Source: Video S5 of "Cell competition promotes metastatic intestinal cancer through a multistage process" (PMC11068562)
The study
The authors culture mouse small intestinal cancer organoids (Villin-CreERT2 Apc fl/fl Kras G12D/WT Trp53 fl/R172H) alone or mixed with wild-type mouse liver cells, and study how the two populations affect each other.

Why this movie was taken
It is a medium control. Some experiments use liver cells turned into hepatocyte-like cells with a differentiation medium (HepatiCult-based, with dexamethasone), so pure cancer organoids, with no liver cells, were filmed in each medium. Left: liver expansion medium. Right: differentiation medium. Green is most likely Dendra2, the label of the cancer cells; the caption does not name the channel. Live confocal imaging in basement membrane extract, probably spinning disc with 5 µm z-steps shown as maximum projections. The printed clock runs from 0 to 70 h; 15 frames, consistent with the 5 h interval in the methods. No scale bar is visible in the first and last frames.

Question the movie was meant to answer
How do pure cancer organoids behave over time in differentiation medium compared with expansion medium?

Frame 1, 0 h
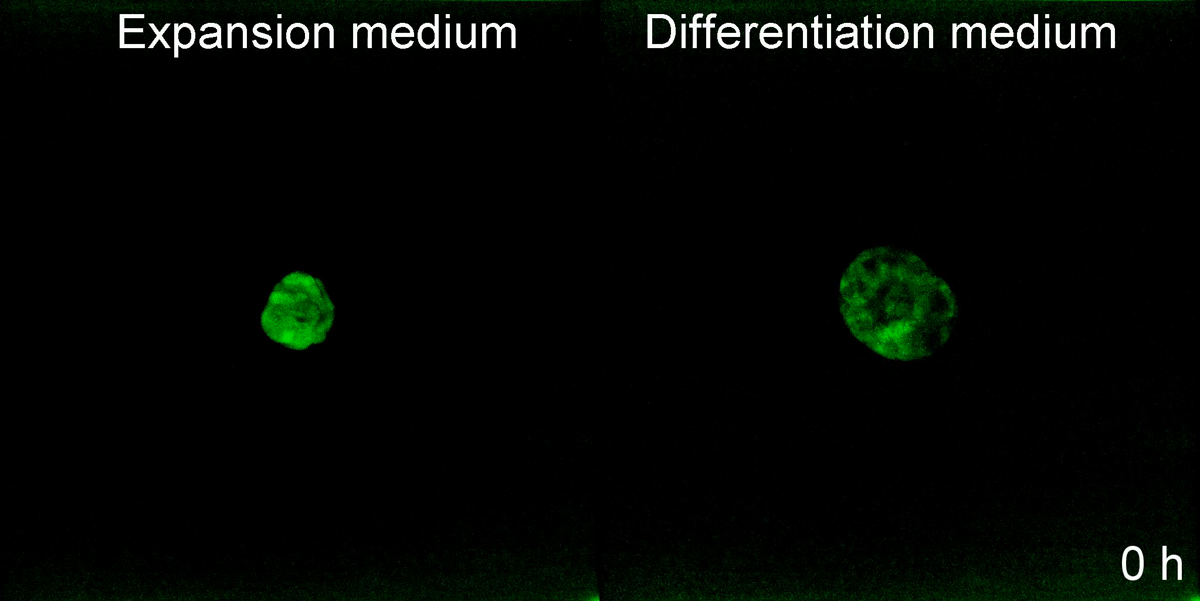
Each organoid here is a ball of mouse intestinal cancer epithelium that grows in basement membrane extract without any liver cells, and Dendra2 most likely marks the cancer cells. In intestinal tumour organoids, polarised cells usually surround a fluid-filled lumen. They enlarge by division and by pumping ions and water inward, which swells the cyst. Apc loss keeps Wnt signalling on without outside ligand, Kras G12D drives growth signalling with less need for EGF, and mutant p53 weakens the brakes on division and death. These cells should therefore depend little on niche factors, and the movie tests whether a medium designed to mature hepatocytes, containing dexamethasone, still changes their growth, shape or survival.

At 0 h both organoids are intact, with smooth to gently lobed borders and no fluorescent cells shed around them. The one in expansion medium is small and compact, with fairly even Dendra2 and only a small dim spot inside, perhaps a narrow lumen. The one in differentiation medium is already about 1.6 times wider, dimmer and patchy; its dark areas could be low-expressing cells, dead cells or lumen, which a projection cannot separate. Because the two start unequal, each must be compared with its own beginning, and one organoid per medium is thin evidence.

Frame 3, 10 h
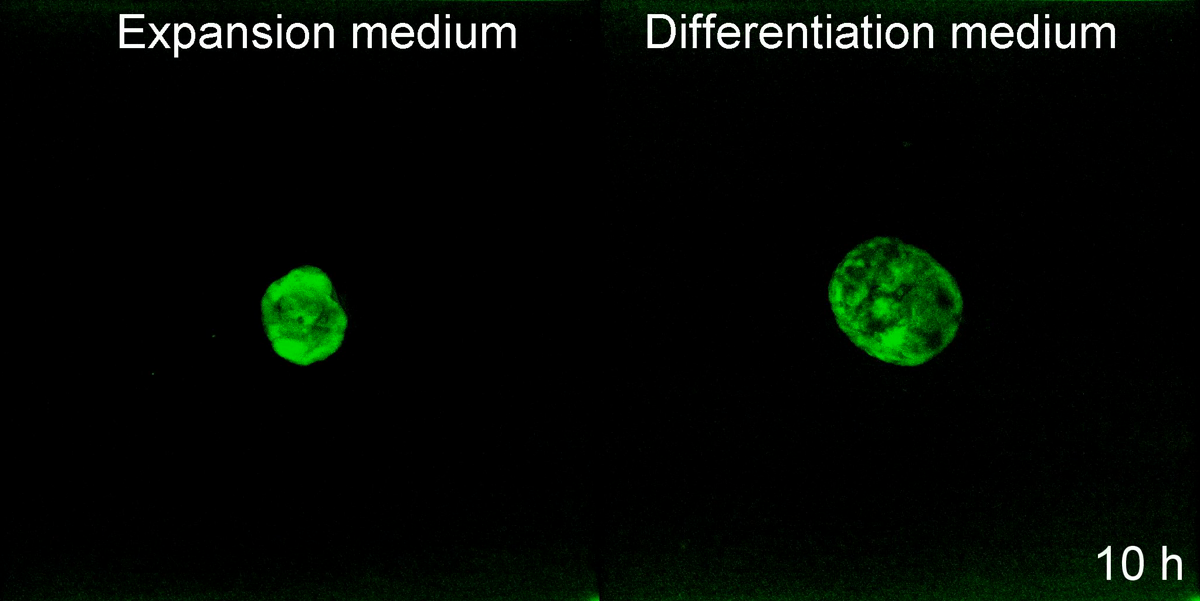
Both organoids grow from the start, so neither medium stops the cancer epithelium in its first 10 h. In expansion medium the projected area rises by about half; in differentiation medium it rises by about a third, from a larger start. Division probably contributes, but cell enlargement or fluid uptake would also widen the outline, and single mitoses are not resolved.

The organoids also change shape differently. In expansion medium the organoid lengthens and bulges into brighter lobes at opposite ends, around a small dark spot that barely widens. This fits uneven growth of a thick cell mass better than lumen swelling. In differentiation medium the indentation seen at 0 h fills in by 5 h and the organoid becomes a smooth oval, perhaps because internal pressure or cell growth pushes the wall outward.

Dendra2 brightens in both, especially in differentiation medium, through more protein, more overlapping cells or a focus shift. The dark patches persist there without visible break-up, so the organoid shows no sign of collapse.

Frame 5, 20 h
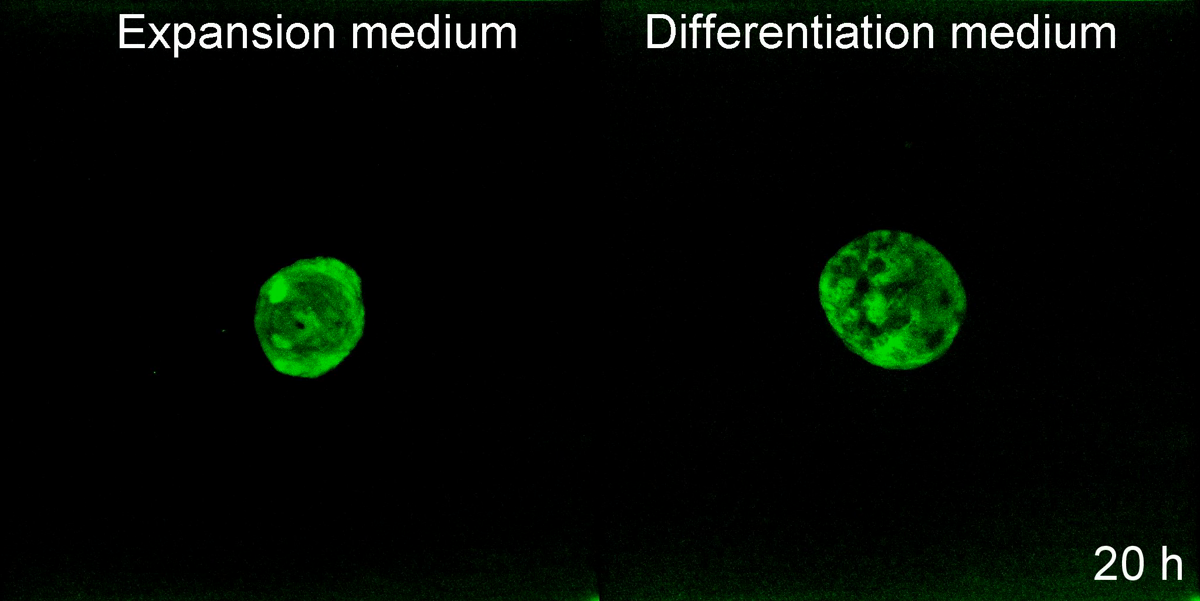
The organoid in expansion medium speeds up, while the one in differentiation medium slows. Projected area rises by roughly 60% in expansion medium over these 10 h, about a fifth in the first 5 h and a third in the second, compared with about a fifth overall in differentiation medium, after about a third in the preceding 10 h. That could reflect the medium, but also the larger starting size, and growth in depth is not measured here.

In expansion medium the notch beside the upper lobe fills in, the outline rounds up, and a dimmer, faintly ringed interior appears inside a brighter rim by 20 h, in the same 5 h as the faster growth. This is what a cyst wall around a widening lumen would give in projection, so my earlier preference for a solid, unevenly growing mass now looks weaker. The small central dark spot is probably not the whole lumen. One strongly Dendra2-positive patch stands out in the upper wall from 15 h, perhaps a single cell or small clone.

In differentiation medium the dark patches persist as the epithelium widens and rounds slightly. Stable patches fit mosaic Dendra2 expression in the wall, though gaps or dead cells remain possible. Both outlines stay intact.

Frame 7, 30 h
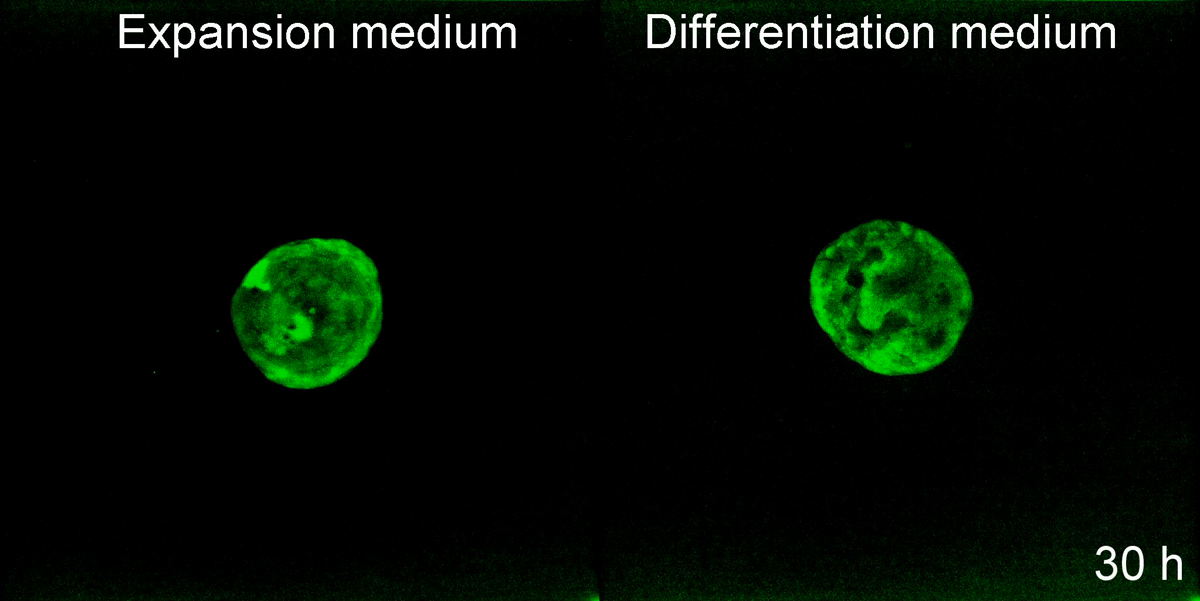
The organoid in expansion medium keeps swelling into a cyst, while the one in differentiation medium still grows, more slowly. Projected area rises about 70% in expansion medium, spread evenly over both 5 h steps, against roughly a quarter in differentiation medium, so the slowing there has not deepened. The two are now nearly equal in width. Starting size alone is a weaker explanation: the differentiation-medium organoid began about as wide as the other was at 20 h, yet grew only a third in its next 10 h. With one organoid each, intrinsic differences remain possible.

In expansion medium the outline becomes nearly circular around a broad dim interior, supporting lumen inflation alongside probable division. The strongly Dendra2-positive patch in the upper wall rounds up at 25 h, then spreads out by 30 h; division or wall stretching could explain this. A second strongly positive patch brightens near the centre by 30 h, so reporter level varies between cells or with depth.

In differentiation medium the main dark areas keep their relative places, and two gaps in the upper wall condense into compact, sharp-edged holes. A mosaic wall that stretches as one sheet fits this better than cells trading places. Neither organoid breaks up.

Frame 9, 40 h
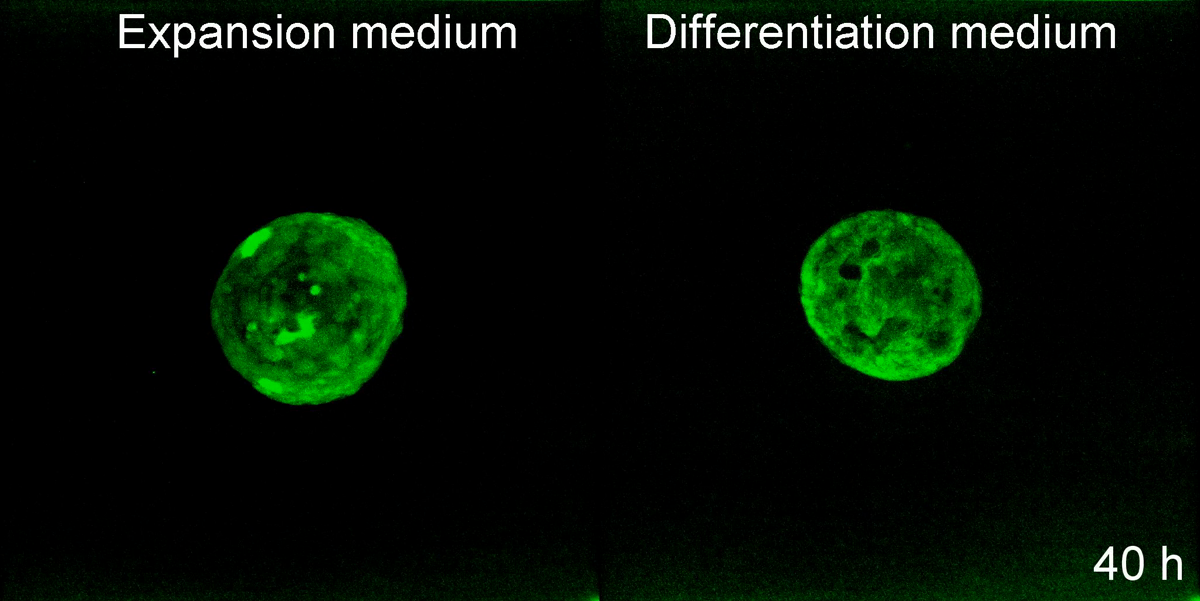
The organoid in expansion medium keeps inflating with hardly any slowing, and overtakes the one in differentiation medium. Its projected area rises just over 60%, split almost evenly between the two 5 h steps, against just under a quarter in differentiation medium, also steady. The gap thus reflects a sustained difference in growth rate, whether from the medium or from the organoids themselves.

In expansion medium the organoid stays nearly circular, and its interior turns dimmer and mottled, as expected if the epithelial wall thins around accumulating fluid. The strongly Dendra2-positive patch in the upper wall flattens along the rim, which favours stretching, though division is not excluded. Small round Dendra2-positive bodies become more numerous over the interior by 40 h. They could be cells or fragments shed into the lumen, or rounded cells in the wall; the projection cannot tell.

In differentiation medium the main dark gaps keep their relative positions while the broad central one fills in, so wholesale cell rearrangement still looks unlikely. The border remains intact, with no sign of collapse.

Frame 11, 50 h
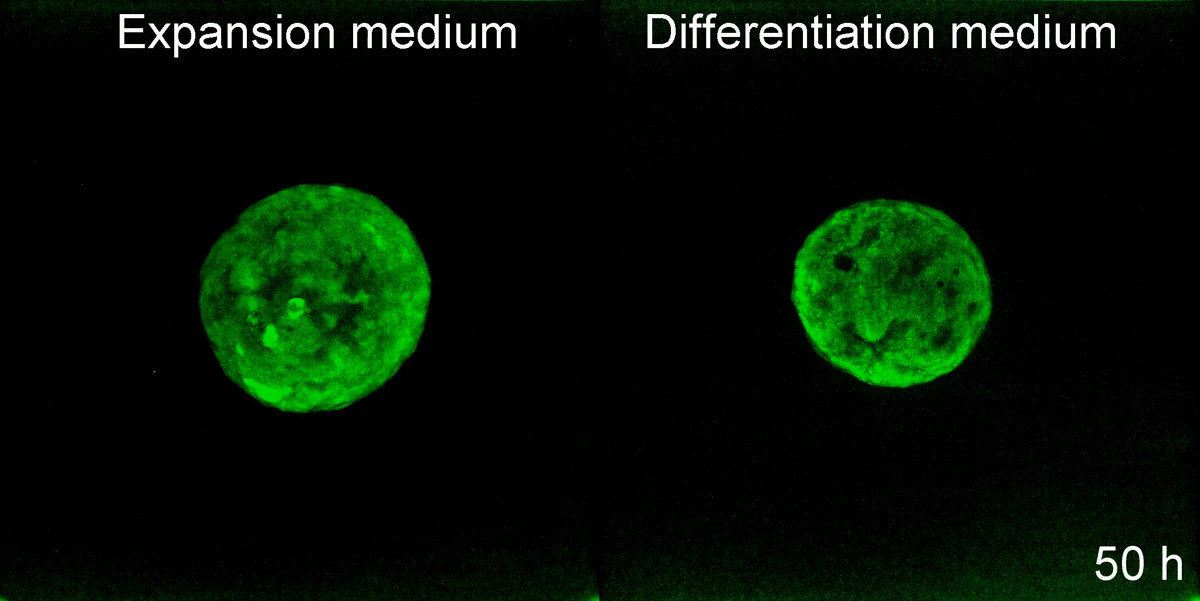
The organoid in expansion medium keeps swelling, but its relative growth slows clearly for the first time: projected area rises about 40%, with the second 5 h step smaller, against just over 60% before. Its diameter still increases almost as fast, so a large cyst may simply need more cells and fluid for each proportional gain. In differentiation medium, area rises a steady fifth, so the difference between the two narrows without disappearing.

In expansion medium, strongly Dendra2-positive cells change individually. The branched central patch rounds into two bodies by 45 h, then leaves a compact body and a small ring by 50 h, while the upper-wall patch vanishes, leaving a slight flattening of the wall. Local cell death or extrusion would fit, but movement out of the imaged depth is possible and no death marker is present. The lower-wall patch persists along the rim.

In differentiation medium, the main dark gaps mostly keep their places as the organoid rounds, and the epithelium remains intact.

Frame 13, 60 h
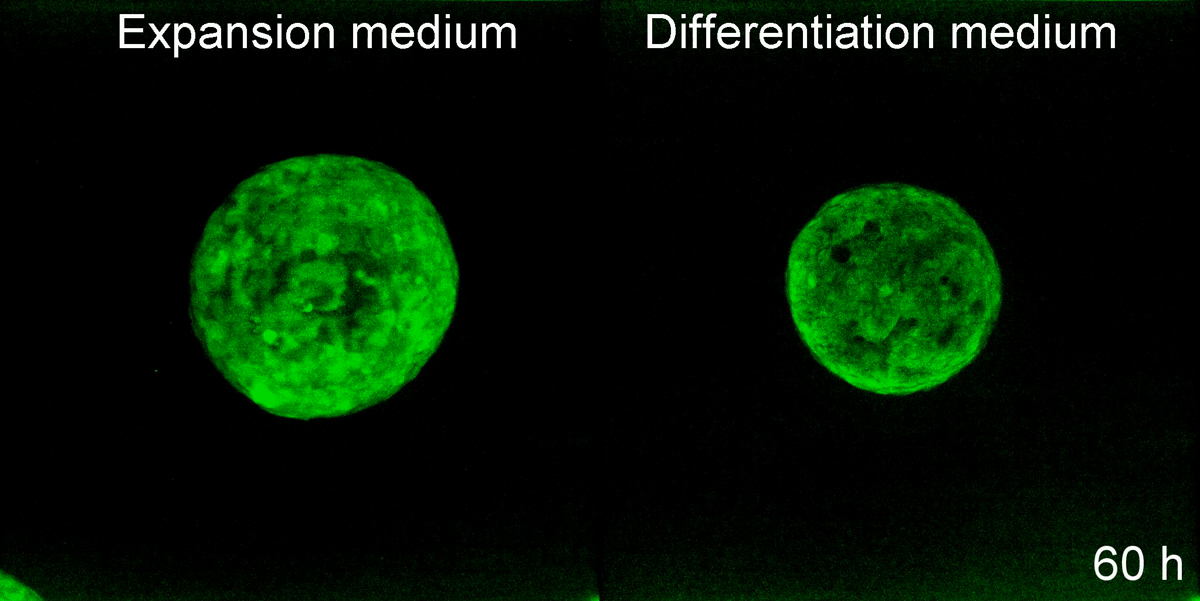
The organoid in expansion medium keeps enlarging, with little further slowing: projected area rises about 35%, nearly evenly over both 5 h steps, against roughly 40% before. In differentiation medium it rises another fifth, so the gap persists without widening. A second labelled organoid edges into the corner of the expansion-medium field by 55 h and reaches further in by 60 h. A small labelled particle in the gel between the two stays in place, so field drift is unlikely; this neighbour is probably growing too, unless it moves by itself.

In expansion medium, Dendra2 brightens by nearly a fifth even as the organoid widens, which stretching and dilution alone would not give; more reporter or more of the wall within the imaged depth could. The small Dendra2-positive ring is a compact body by 55 h and only a small remnant by 60 h, while its neighbour shrinks and rounds. This strengthens local death or extrusion, although depth changes remain possible. A broad, faint ring of labelled material now lies near the centre, perhaps a wall fold or shed cells. The outline stays intact.

In differentiation medium, the sharp round hole in the upper wall persists and the gap beside it becomes rounder and darker. Both are probably unlabelled cells or local spaces; the epithelium stays smooth and round.

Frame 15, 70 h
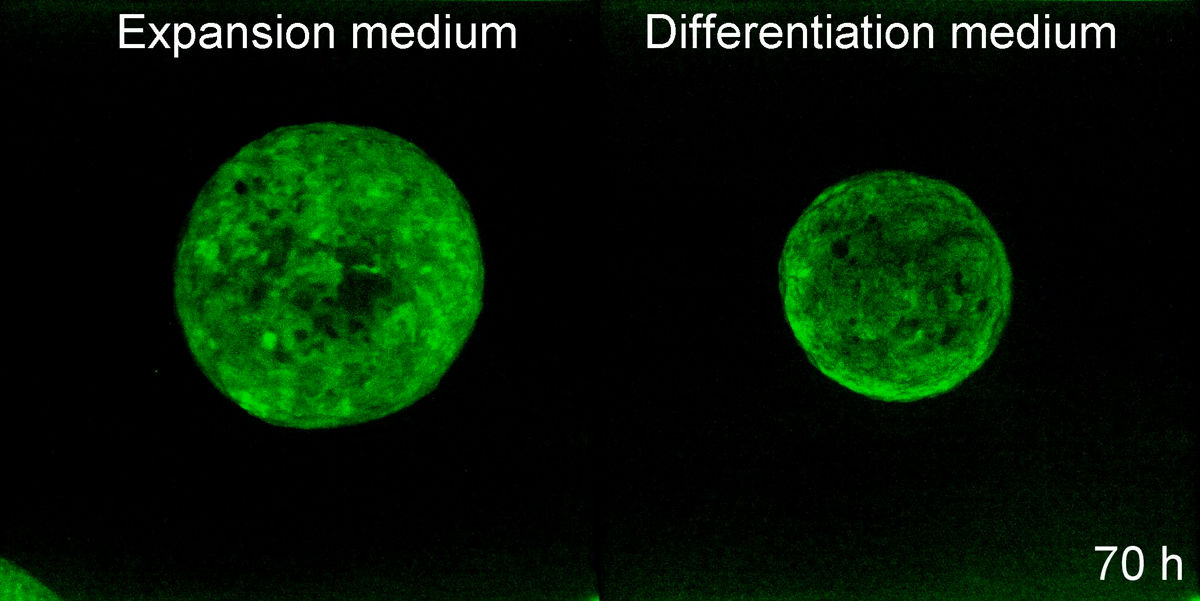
Both organoids are still growing as intact epithelial balls at the end. Projected area rises by about a third in expansion medium, evenly over both 5 h steps, and by just under a fifth in differentiation medium. Over 70 h this compounds to roughly 17-fold versus 4-fold, so differentiation medium permits growth and survival but may slow it. One organoid each, unequal at the start, cannot settle that.

In expansion medium, small dark gaps multiply below the centre and one sharp round hole opens in the upper wall, so such holes are not peculiar to differentiation medium. As the central dark area broadens, a labelled spot beside it draws out into a thin strand. A stretched wall with unlabelled cells or local thinning would fit, as would the dimmer Dendra2. The faint central ring becomes a patch, and its tiny bright remnant is lost, but the neighbouring compact body persists, so my case for local death or extrusion applies only to the former.

In differentiation medium, one round hole persists while its neighbour fades.

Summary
Each organoid is a closed ball of mouse intestinal cancer epithelium, probably surrounding fluid. Such cysts enlarge through cell division and ion-driven water uptake. In other work, mouse intestinal organoids that lost Apc grew as polarised spherical cysts and survived without R-spondin [PMC5833359]; active Kras is thought to reduce dependence on EGF. These changes should help the cells grow without liver cells, although no signalling is visible here.

In expansion medium the small, lobed organoid of 0 h gained a brighter rim and dimmer interior between 15 and 20 h, as its growth sped up, and was nearly circular by 30 h. This fits a widening lumen, though projections cannot prove it. Strongly Dendra2-positive patches were prominent at 40 h; the upper-wall patch had gone by 50 h. By 70 h projected area had grown about 17-fold.

In differentiation medium the organoid started about 1.6 times wider, with patchy Dendra2. It became a smooth oval by 5 h and then a round ball, growing about 4-fold by 70 h while its broad dark areas shrank or filled in, mostly without changing places. Both outlines remained intact.

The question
Pure cancer organoids grow and stay intact for 70 h in both media, so differentiation medium does not cause collapse or regression of the organoid filmed. Comparing 0 h with 70 h shows this clearly. Growth was slower there: area doubled about every 34 h on average, against 17 h in expansion medium. Starting size alone is unlikely to explain this. The two organoids were nearly equal in width at 30 h, yet over the next 40 h area grew about 4-fold in expansion medium and about 2-fold in differentiation medium. The movie answers only partly: one organoid per medium, unequal at the start, cannot separate a medium effect from intrinsic differences.

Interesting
1. Diameter rises almost linearly in differentiation medium throughout, and in expansion medium from about 20 h, roughly twice as fast there. Surface-limited fluid transport or slower wall expansion could explain this. I am confident of the trend, not the cause. Counting nuclei in 3D, EdU labelling and forskolin or CFTR inhibition would separate division from swelling.

2. In expansion medium, strongly Dendra2-positive patches change or vanish individually, including the upper-wall patch between 45 and 50 h, while growth continues. Extrusion or death is possible, but so is spreading, dilution or movement out of depth; my confidence is low. A caspase reporter, full z-stacks and imaging every 10 minutes would test it.

3. Sharp holes in Dendra2 appear in both media; one in differentiation medium can be followed from about 20 h, is compact by about 30 h and persists to 70 h. They may be unlabelled cells, local spaces or, speculatively, mucus-filled goblet cells. Persistence is fairly certain, identity is not. Membrane and nuclear dyes plus MUC2 staining would distinguish them.

